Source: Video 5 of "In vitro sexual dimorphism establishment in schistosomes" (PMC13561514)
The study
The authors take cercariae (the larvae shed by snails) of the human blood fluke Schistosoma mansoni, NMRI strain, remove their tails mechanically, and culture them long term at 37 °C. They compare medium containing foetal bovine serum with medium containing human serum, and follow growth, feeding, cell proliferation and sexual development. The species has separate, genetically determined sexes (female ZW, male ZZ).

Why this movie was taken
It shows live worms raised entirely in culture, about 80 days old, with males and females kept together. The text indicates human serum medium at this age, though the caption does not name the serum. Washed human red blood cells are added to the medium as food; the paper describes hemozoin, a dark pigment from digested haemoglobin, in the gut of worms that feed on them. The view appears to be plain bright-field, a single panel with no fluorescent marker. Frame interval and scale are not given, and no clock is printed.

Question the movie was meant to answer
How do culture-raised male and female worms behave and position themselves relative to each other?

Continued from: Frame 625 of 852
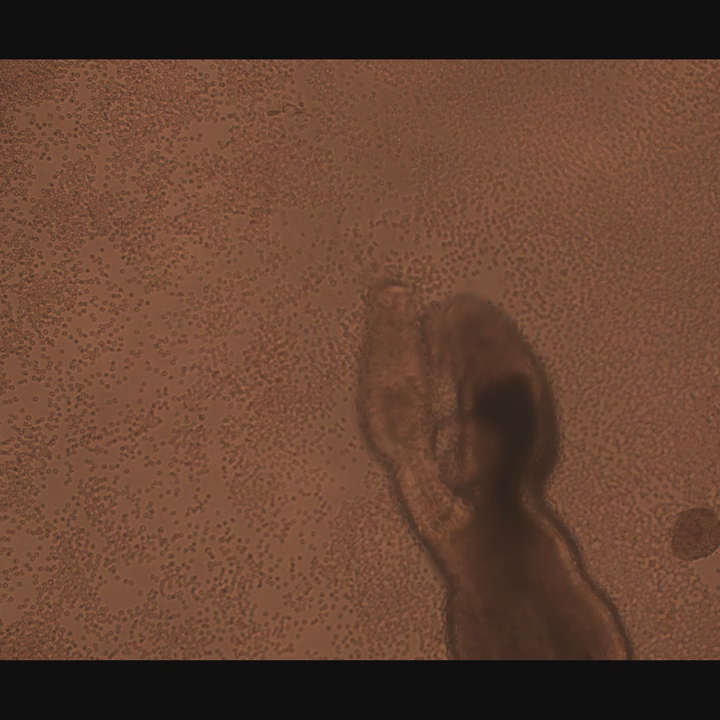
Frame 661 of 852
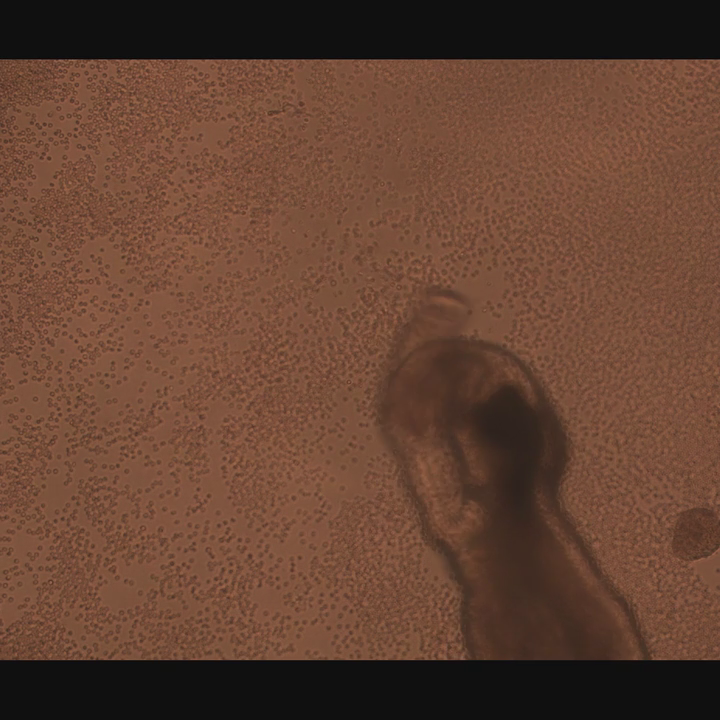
The stout worm completes its curl by folding its head across the slim worm's forebody, the closest the two front ends have come. Its head first drops into focus, then sweeps steadily toward its partner and slows once it reaches the slim worm's outer edge, probably through longitudinal muscle shortening on its ventral side. The slim worm's inner edge remains traceable through the head early in the fold, so the bodies cross at different heights. The wrap could press on the partner, but no sucker grip is visible.

The slim worm stays upright through most of this, its tip projecting beyond the stout head. Late on, the tip bends toward its partner's side and blurs, with a bright curved rim that is probably its oral sucker turning.

The stout worm's dark meal becomes peaked at its front but does not follow the folding head, supporting an intestinal position behind the oesophagus. The trunks shift slightly together and the presumed canal lip stays in place, consistent with a continued hold.

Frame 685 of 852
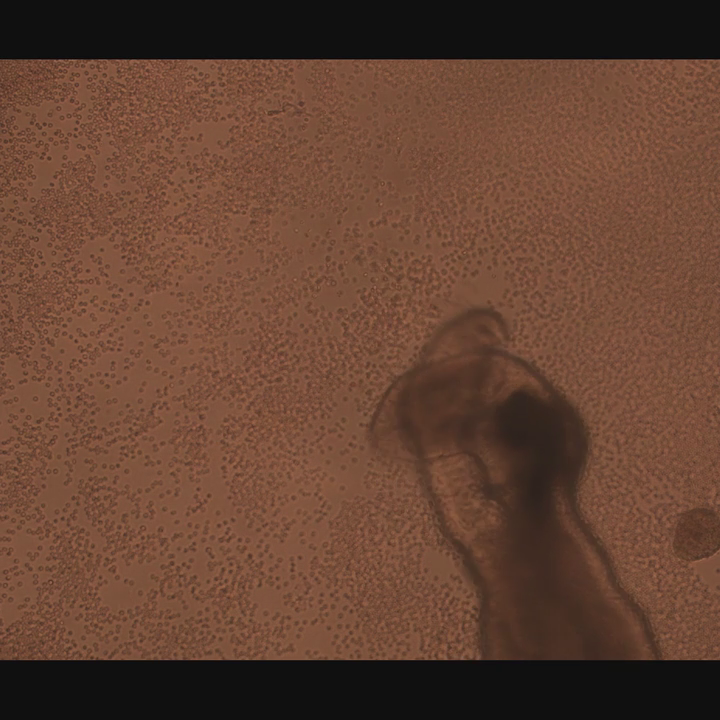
The stout worm deepens its fold until its head reaches past the slim worm's far side, so it now lies across the whole width of its partner. Its front margin first sharpens into a fine border across the slim forebody. It then holds almost still before the head spreads outward as a thin, pale flap late on, probably through ventral longitudinal muscle shortening and the head flattening against its partner. The slim worm's outer edge shows through this flap, confirming that the bodies are stacked. Close contact is likely, but no sucker grip or drawn-in tissue is visible.

The slim worm remains mobile beneath the wrap. Its tip comes into focus with a rim around a small dark spot, probably its oral sucker opening, then hooks toward its partner's side and blurs. No red cell is seen entering.

The stout worm's meal again stays behind the folding head. Late on, the trunks shift sideways together, so the hold survives while both heads move.

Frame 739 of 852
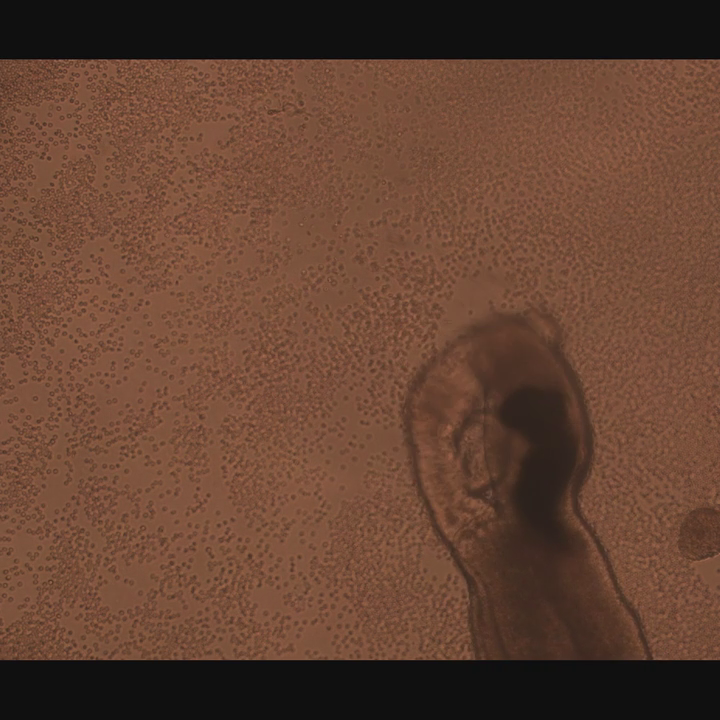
The worms exchange wrapping roles: the stout worm withdraws its fold, and the slim worm arches across its partner's forebody. The stout head holds its wrap briefly, then swings quickly upward off the slim worm, blurring as ventral longitudinal muscle probably relaxes. Meanwhile, the slim tip hooks farther over until its rounded end, probably its oral sucker, reaches the stout worm's outer edge as a small knob, then blurs. Longitudinal muscle on the partner's side probably drives this bend. The forebodies finish as one compact oval with the stout tip hard to trace; contact is likely, but no sucker grip is visible.

The stout worm's meal moves backward as its head unfolds. Its hind part swells and pushes past the narrow neck into the trunk, while late on the front lobe shrinks and a waist forms between them. Unbending and a change of focus may contribute, but loss in front matched by gain behind suggests that content is squeezed tailward, the opposite direction to the earlier bolus.

A curved rim sharpens between the worms, probably a ventral sucker turning, though its owner is uncertain. Lengthwise lines emerge in the still-joined trunk, consistent with canal folds or the enclosed partner's edges, modestly supporting a male–female embrace.

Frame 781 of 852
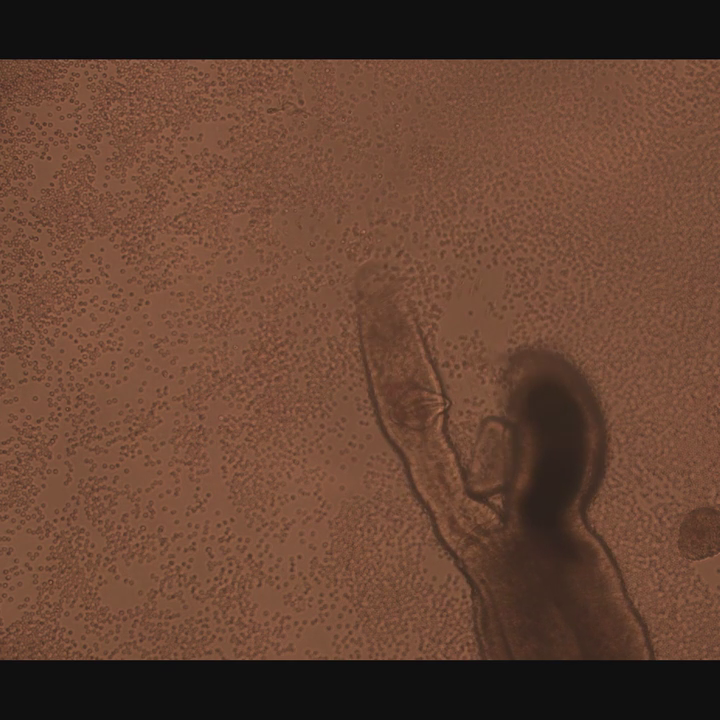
The slim worm ends its wrap and begins a fifth outward search. It first holds its arch, then quickly slides its hooked tip off the stout worm and lifts it out of focus. As its forebody swings outward it narrows and lengthens, probably as circular muscle squeezes while longitudinal muscle on the partner's side relaxes, and the tip then lowers toward the focal plane.

The withdrawal exposes the stout worm's rounded head, which had been lying beneath the arch. The curved rim of uncertain owner stays on the stout worm's inner side, so it is that worm's ventral sucker. Its lower corner still abuts the slim worm's edge, but no tissue is drawn in.

The slim worm's sucker folds now end at a small projection facing its partner, so the earlier idea that its ventral surface faces away was not a fixed orientation; its forebody probably rolls.

The stout worm's meal pushes slightly farther back early on and then stays behind the neck. Late on, its head blurs and the waist of the meal fades, which tilt could explain, but the tailward shift persists and so is probably a real movement of gut content. The trunks stay joined.

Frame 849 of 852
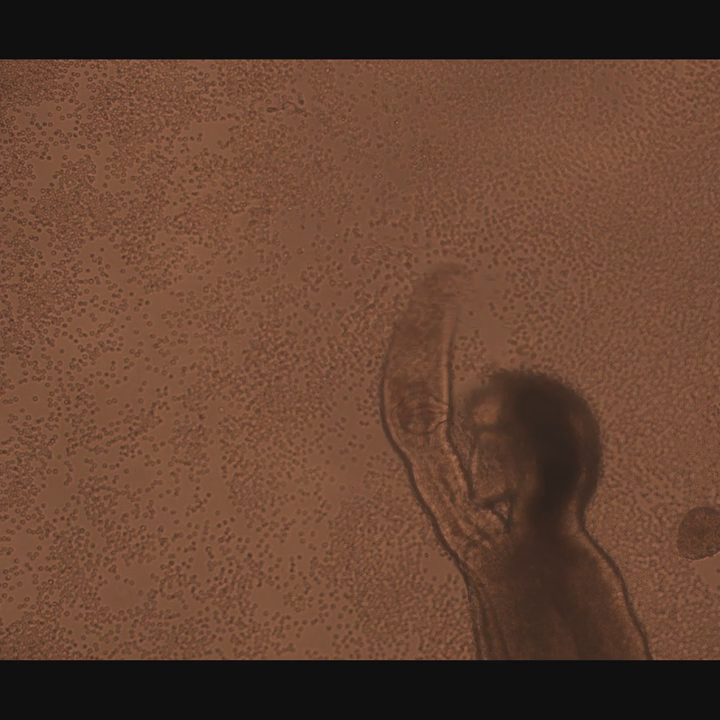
The slim worm ends its fifth search and returns toward its partner while the stout worm curls its head inward. The slim worm stays outstretched at first, then lifts its tip out of focus, swings upright and bends toward the stout worm, its tip blurred by motion. Its sucker projection now lies on the inside of this bend, so longitudinal muscle on the ventral side probably drives the return. Red cells between the two heads tumble, probably stirred by the moving bodies, but none is seen entering a mouth.

The stout worm curls steadily, mostly before its partner swings back, then holds. Its head comes over its own ventral sucker, and a pale patch near the tip, probably the oral sucker, turns toward the slim worm. The dark meal bends with the body but stays behind that patch. The ventral sucker's lower corner still abuts the slim worm without visible suction.

The slim worm's neck remains bunched at the presumed canal lip and the trunks stay joined. Across the movie, a persistent trunk hold with freely moving heads supports male–female pairing in culture, although sex, sexual maturity and active feeding remain unconfirmed here.

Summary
Two culture-raised schistosomes stay joined at the trunk while their front ends move independently. The slim worm's body enters the stout worm's trunk at the same place throughout, consistent with a female held in a male's muscular canal. Opposing longitudinal and circular muscles probably bend, stretch and shorten each soft body. No clock is shown, so times are frame numbers.

The slim worm makes five outward searches, farthest out at about 41, 203, 347–365, 541 and 800; the last is still returning at the end. Between searches it curls over the stout worm's ventral sucker (about 121 and 409–469). The stout worm curls toward its partner (by 137), rears into a compact ball (409–523) and extends (by 589). It then folds across the slim worm (625–685), before the slim worm arches over it (by 739). Both worms end near one another (849). The slim worm's ventral sucker opens away from its partner early on (91, 437) and toward it late (757 onward), so its forebody probably rolls while its trunk is held.

The stout worm's dark meal, probably blood and hemozoin in the intestine, moves in both directions. A dark patch builds up in the trunk (61–121), travels forward and joins the front meal (about 149–187); later, content shifts backward past the neck (about 685–745). Other changes of its outline go with tilting or bending. No red cell is seen being swallowed, and no sucker visibly grips the partner. Males elsewhere grab red cells about four times a second with the oral sucker (PMC4133383). The picture here changes only about every six or seven frames, so rapid feeding could be missed.

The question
The movie answers the question partly. The worms position themselves side by side with trunks joined and heads free, and they alternately move apart and curl over each other. Frames 1 and 241 show separate heads on a shared trunk; frame 481 shows one head balled up beside its mobile partner; frame 661 shows the stout head across the slim one; and frame 849 shows the trunks still joined. The narrow neck entering a curved border (523 onward) best supports a male's canal. The canal is never fully resolved and the hind bodies lie outside the view. Sex is inferred from body form, so a same-sex embrace, known in schistosomes, remains possible. How pairing began and whether it is fertile are not shown.

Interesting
1. The slim worm's forebody and neck stay pale (241, 849), while its partner's gut is dark. Females from hosts eat roughly nine times as much blood as males (PMC4133383), so this worm may be poorly fed or immature, or its meal may lie hidden in the trunk. The forebody ahead of its sucker probably holds only oesophagus, so the pale neck is the better clue. Confidence is moderate for the contrast, low for its cause. Fluorescently labelled red cells, W-chromosome PCR and ovary staining would test this.

2. The slim worm's searches recur while its trunk is held, the first four about 155–180 frames apart and the last after about 260. They could be sensory or food-seeking, or an intrinsic motor rhythm. Confidence is high that they repeat, low about function. Compare paired and separated worms, with and without red cells, in timed recordings.

3. Gut content runs forward along a nearly still trunk (149–187) and later backward (685–745). This may mix the meal in a gut with one opening. Confidence is high that content moves forward, moderate for the backward shift because the body unbends then, and low about function. Longer recordings of labelled meals would test this.

4. The stout worm's ventral sucker keeps meeting the slim worm's edge (589, 849), and the heads exchange wraps (661–739). This may be mutual touch or light anchoring; overlap at different depths could mimic it. Confidence is low. Side-view or three-dimensional imaging, and immobilising one partner, would separate contact from coincidence.

